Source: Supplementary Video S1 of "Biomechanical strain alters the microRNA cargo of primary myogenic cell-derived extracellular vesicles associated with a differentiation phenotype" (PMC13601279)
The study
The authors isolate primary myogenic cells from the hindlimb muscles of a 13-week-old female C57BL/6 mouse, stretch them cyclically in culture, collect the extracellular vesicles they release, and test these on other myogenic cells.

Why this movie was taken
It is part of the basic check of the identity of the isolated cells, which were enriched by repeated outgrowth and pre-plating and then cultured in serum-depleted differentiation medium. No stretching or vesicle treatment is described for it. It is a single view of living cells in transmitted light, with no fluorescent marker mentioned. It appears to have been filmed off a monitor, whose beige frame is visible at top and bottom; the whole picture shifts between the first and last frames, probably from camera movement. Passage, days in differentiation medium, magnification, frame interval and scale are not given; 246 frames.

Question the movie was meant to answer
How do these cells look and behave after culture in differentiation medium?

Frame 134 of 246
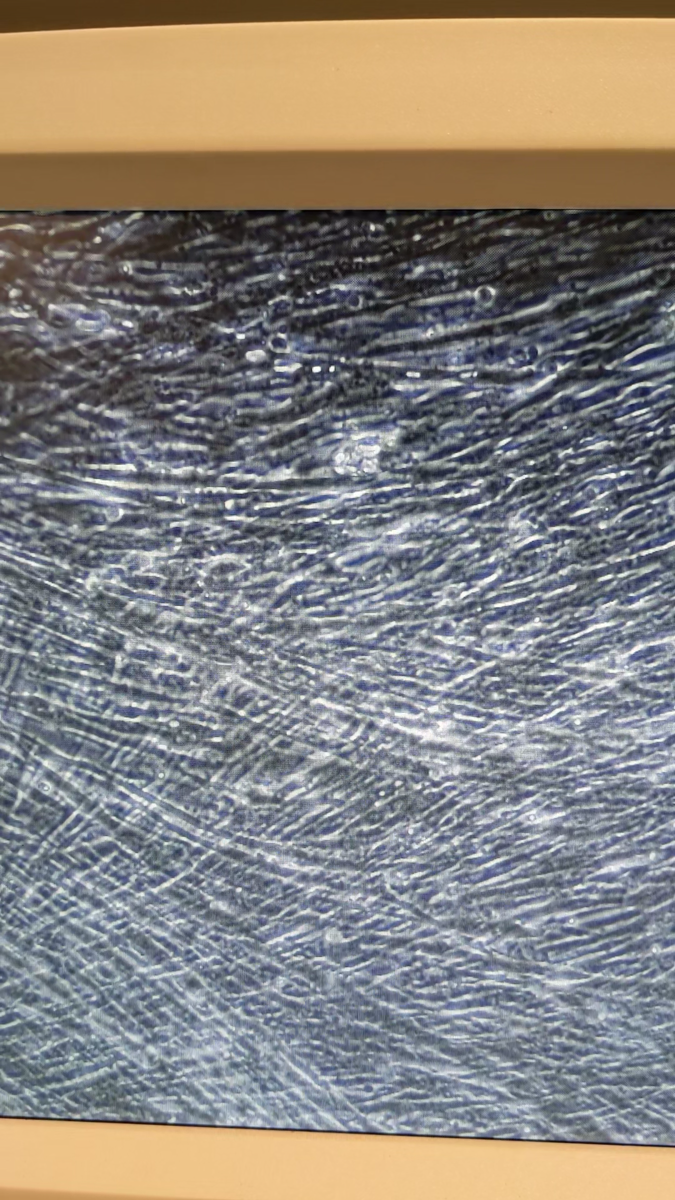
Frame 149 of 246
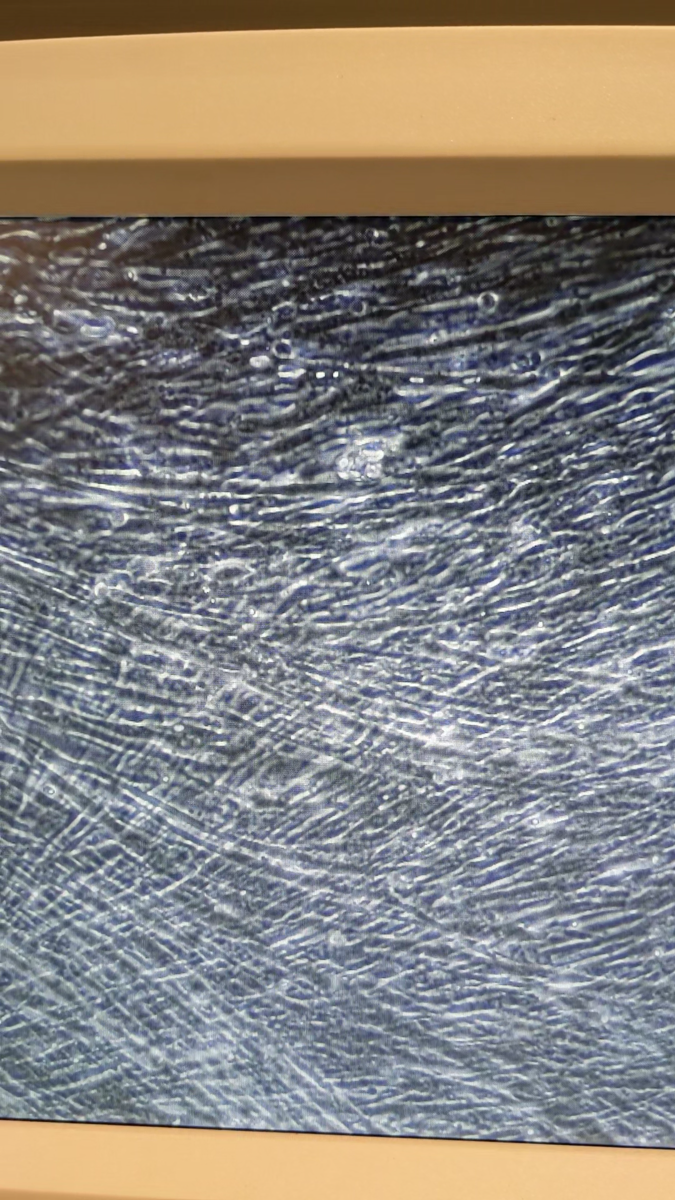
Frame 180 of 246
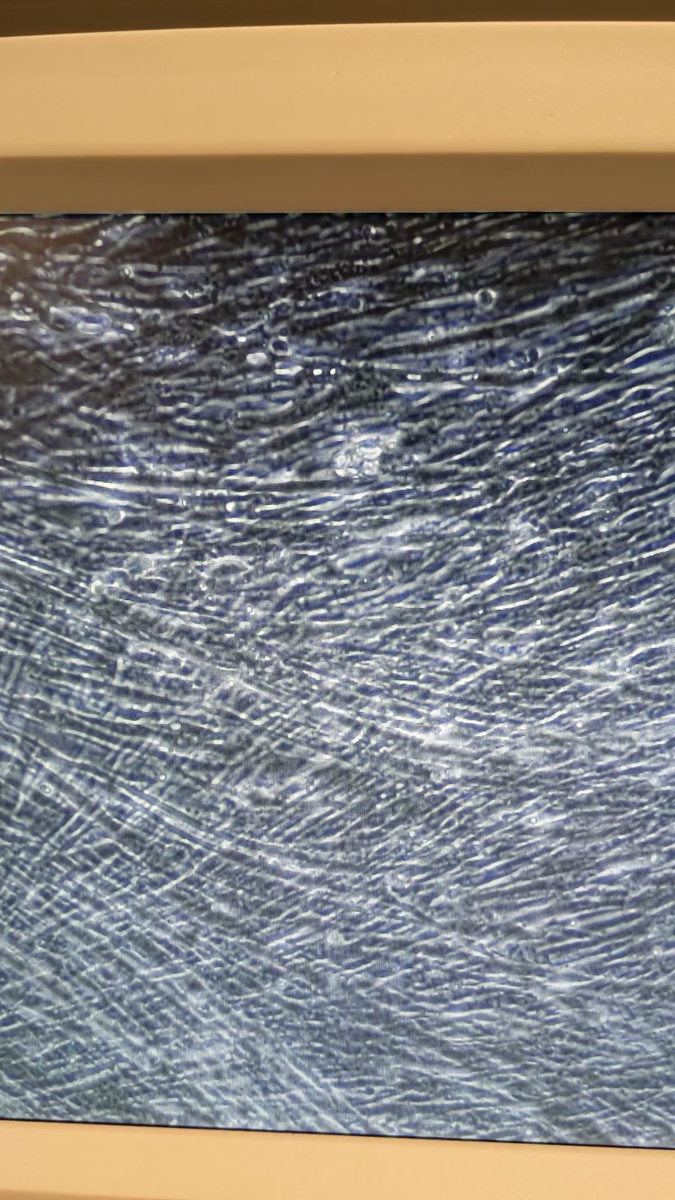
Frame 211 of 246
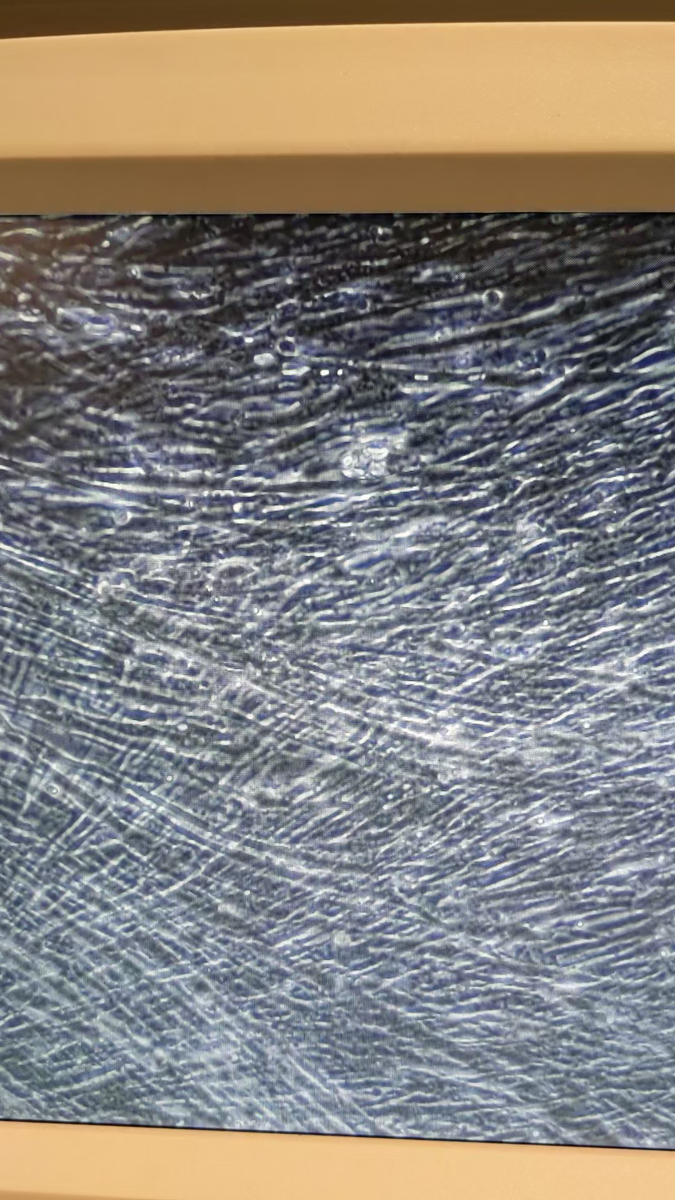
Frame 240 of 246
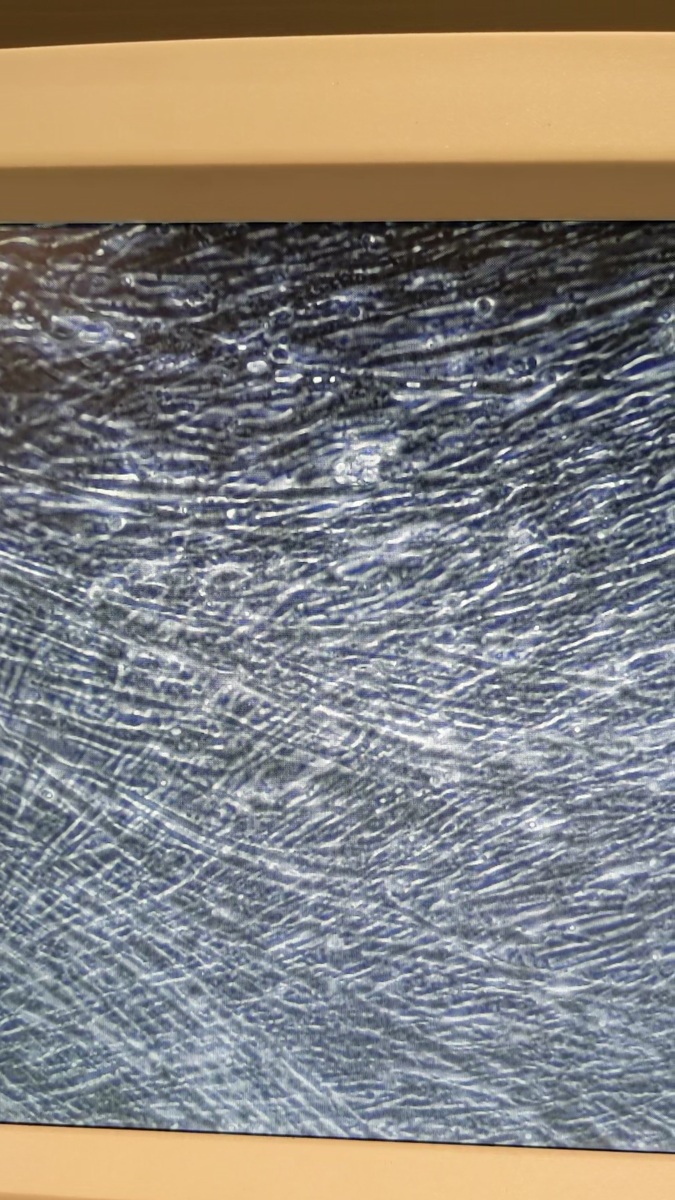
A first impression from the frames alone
One rare event moves several otherwise separate strands within one or two frames. According to the frame-by-frame notes, the row-carrying strand shortens by about 2 to 2.5% and mostly recovers by frame 189. Strands flanking the round-cell cluster shift sideways at the same moment and carry the cluster with them. This is the only clear contraction of that strand in 246 frames, and the only event that involves so many strands, whereas the other units repeat with single-strand motion. Candidates are a branched myotube, remaining electrical coupling between neighbours, a strong contraction dragging attached tissue, or a single unit with a much longer interval than the film. The sparse contact sheets cannot separate these.

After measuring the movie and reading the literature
One rare twitch moves several muscle strands together
Once in the film of cultured mouse muscle fibres, two strands, the area where they meet and one distant strand moved in the same displayed picture; this was most likely one connected group twitching rarely, and a single event cannot show whether separate fibres were linked.

Cultured myotubes often twitch without nerves, and this film was taken to show that the isolated cells are muscle. The question is whether frames 186-189 show separate strands acting together. What cannot be tested comes first: membranes cannot be traced and calcium was not imaged, and there is one event in one movie.

The event is real. After registration, motion rises from 2 moving blocks at frame 185 to 321 at 187, reaching 6 px, and is nearly gone by 192. The row-carrying strand shortens 1.8% in its right segment while its left segment is stretched; it does so at no other time. The strand beside the round cells shifts sideways and carries them. A fan at the right edge and a distant lower strand also move. Quiet tissue is still and camera shift smooth.

Order of onset cannot be read: frame 186 blends two monitor pictures with a smooth left-right gradient.

Does it show separate strands joining in? Not on this evidence. Row and fan show this pattern 1 of 1 time at every threshold, so they may be one connected unit with an interval longer than the film. Four of nine other units clearly stayed silent; the diagonal unit moved weakly and the rest lie in moving tissue and cannot be judged. The event is large but not alone: a unit near y 650 moves a comparable, somewhat smaller area 7 times.

Some measurements go against one simple unit. Recovery differs: at frame 189 the row is at 12% of peak, the cluster strand at 62%. The cluster strand's middle also moves in diagonal-strand events, although with the distance fall-off expected of drag. And the lower strand, which fired alone at frame 47, fires in the same refresh: p = 0.024, uncorrected and chosen after the fact. Overall coincidences do not exceed chance (17 against 18.9), but injected controls show that test would only marginally flag a single five-unit event. Coupling is thus not excluded.

The source paper reports only spontaneous contraction. The nearest paper describes synchronous and propagating activity in nerve-free rat myotubes, with coupling and branching left open in the same way; another shows partial synchrony before near-complete synchrony. My reading is a rarely firing connected group, about 55%, coupling of distinct myotubes about 25%, dragging about 15%. Membrane labelling with fast calcium imaging over minutes would decide.

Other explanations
1. Distinct myotubes electrically coupled, about 25%. For: different recovery speeds; the lower strand, which fired alone at frame 47, fires again in this refresh. That specific coincidence has p = 0.024 (within 1 frame) or 0.041 (within 2), uncorrected, chosen after seeing it. Against: across 14 units, coincident pairs were 17 against 18.9 expected. But that test is weak for this claim: with injected data it gave p = 0.055 for one event of 5 units, and p = 0.05 for one tied pair; it caught 2-3 tied pairs or one 8-unit event. It therefore does not exclude a one-off link. Four or more units in one window arose in about 6% of shuffles.
2. One strong contraction dragging the rest, about 15%. For: the row's left segment is stretched, and drag between neighbours is demonstrable in diagonal-strand events. Against: tissue between row and cluster strand (y 410-440) moves 0.38 px while each strand moves 2-3 px, and recoveries differ. The lower strand is separated in-field by tissue at noise and moves the other way; an off-field link is not excluded.
3. Chance overlap of independent rare units, about 4% for row, cluster strand and fan (estimate); quite possible for the lower strand.
4. Camera, monitor or dish jolt, about 1%.

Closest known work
Nearest, opened: PMC5095645. Nerve-free cultured rat myotubes: concomitant bursts over 0.8 mm, some almost perfectly synchronous, some propagating at 150-200 cm/s; sometimes bifurcating myotubes; authors leave open coupling/incomplete fusion versus branches of one myotube. Same: partial synchrony and the same unresolved alternatives. Differs: electrical recording, rat, repeated bursts.
Opened: PMC6190753. Day 19: mixed activity with some blocks firing somewhat synchronously; day 31: nearly the whole chip, about 0.2 m/s. Same: partial synchrony among separately firing units. Differs: electrical.
Not opened: PMC10427763 (myotube contractility by image velocimetry), PMC1513252 (connexin 43 in myoblasts).
Left as new: only a displacement map of one such event in mouse cells.

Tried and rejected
- Left-to-right spread: rejected as a display/readout blend.
- Recruitment of the cluster strand's repeating left-end unit: not supported; tissue moves opposite to that unit's own events (cosine -0.67 at 187), and its own onsets are at frames 169 and 196. A superimposed weak firing would be hidden. Unsigned decomposition did give this unit, the upper-left units and the diagonal unit some weight at 187 (0.37, 0.92, 0.37, 0.57); the signed test does not support these as firing.
- My earlier statement that none of the strands repeats its pattern: narrowed to row and fan after a check.
- Earlier row contraction: frames 69-72 show 0.7 px with another pattern and no shortening of the right segment.
- General synchrony: not found, but the test has low power for one-off events.
- Bezel edge tracking was noisy; quiet tissue and fitted shift are relied on.
- Absolute times and speeds: not computed; no frame interval or scale.
- Basis fit: 84% of frame-187 motion energy unexplained against 1-2% for other large events; unequal comparison, as only frame 187's neighbourhood was left out of the fit.

